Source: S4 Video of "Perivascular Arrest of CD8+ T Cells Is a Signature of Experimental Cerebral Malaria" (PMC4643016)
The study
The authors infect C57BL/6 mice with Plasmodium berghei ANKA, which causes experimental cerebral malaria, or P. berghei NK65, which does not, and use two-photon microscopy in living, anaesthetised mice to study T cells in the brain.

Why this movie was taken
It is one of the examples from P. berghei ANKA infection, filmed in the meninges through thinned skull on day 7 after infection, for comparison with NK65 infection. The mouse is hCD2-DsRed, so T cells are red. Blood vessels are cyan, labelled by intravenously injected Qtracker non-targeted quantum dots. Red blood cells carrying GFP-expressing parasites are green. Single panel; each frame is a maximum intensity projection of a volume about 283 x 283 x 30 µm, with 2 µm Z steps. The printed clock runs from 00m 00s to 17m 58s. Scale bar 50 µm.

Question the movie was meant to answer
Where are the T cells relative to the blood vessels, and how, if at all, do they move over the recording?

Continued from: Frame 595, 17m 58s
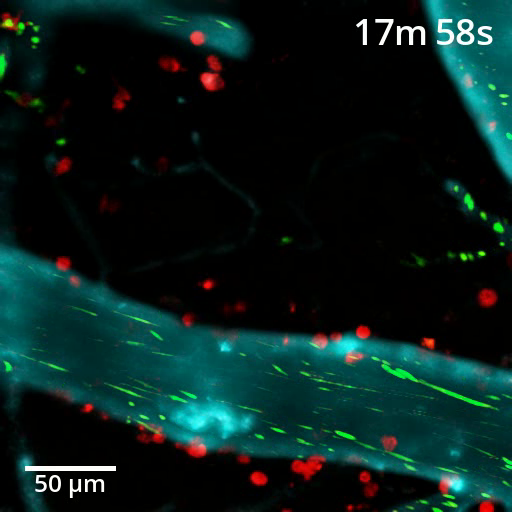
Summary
In this inflamed meninges, T cells have gathered along vessels and in the tissue, and three behaviours coexist. Most T cells at vessel walls are held, probably by adhesion molecules; the cell near the dense group stays within about 3 µm of its place from 00m 00s to 17m 58s while parasitised cells stream past. A minority crawl at roughly 8-20 µm/min with changing shape, as expected of amoeboid migration. One crosses the large vessel's outline and then heads upstream to the wall beside the dense group (08m 51s-13m 25s), and tissue T cells make and break brief contacts (04m 05s-04m 46s). A few arrive with the blood: rows of DsRed+ profiles or sudden downstream jumps along the large vessel (06m 22s, 07m 31s, 07m 45s, 11m 35s-12m 16s, 14m 45s, 16m 22s-16m 36s) suggest rolling, several followed by firmer adhesion. One T cell squeezes along a capillary from 02m 15s, then pauses from about 05m 40s until it fades late on. Large vessels stay perfused. Fine branches carry parasitised cells in trains with transient queues, and quantum-dot signal outside vessels does not rise.

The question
T cells lie mainly along the large vessels, with others in the tissue, and arrest is the commonest behaviour at the vessels. At least a dozen, several of them just outside the plasma outline, keep the same places for all 18 minutes. These are perivascular cells arrested throughout. Others crawl along vessels or through tissue (05m 40s-06m 50s, 12m 16s-13m 11s). For T cells overlying the lumen, projection hides whether they are inside or outside. In other work on the same infection, parasite-specific CD8+ cells arrested or slowly crawled on both surfaces, mostly the luminal one (PMC5131904). One T cell lies wholly over the lumen at 06m 50s, straddles the wall by 08m 38s and is wholly outside by 10m 00s; this may be extravasation, but a path over the outer surface is not excluded. The same tracking of the study's other movies gives a median displacement over about two minutes of 1-2 µm in two ANKA examples, including this one, and 5-8 µm in two NK65 examples, so arrest is much commoner with ANKA. The movie cannot identify CD8+ cells or say what holds them.

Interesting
1. Quantum-dot-rich patches remodel: the largest is clustered at 00m 00s, ring-like at 13m 11s and curved at 17m 58s. A T cell also slows at another patch by 17m 45s. They may be living perivascular phagocytes that engage T cells. Confidence: moderate for phagocytes, low for engagement. Test with a macrophage reporter and differently coloured parasites, then deplete macrophages and measure T cell dwell time.

2. One T cell stays in a capillary for over ten minutes, yet parasitised cells appear on both sides by 14m 19s. Its arrest may reflect adhesion rather than a complete plug. Confidence: moderate for arrest, low for cause. Test by line-scanning flow around such cells before and after blocking LFA-1.

3. Parasite GFP spots in the small-vessel region beside the smaller vessel stay fixed throughout, unlike the passing trains, and two T cells come to lie against or over them from about 15m 27s. They may be sequestered infected cells, or parasites taken up by perivascular macrophages, as reported elsewhere (PMC5131904), which could then present antigen. Confidence: high for immobility, low for identity and for engagement. Test with endothelial and phagocyte markers in single Z planes.

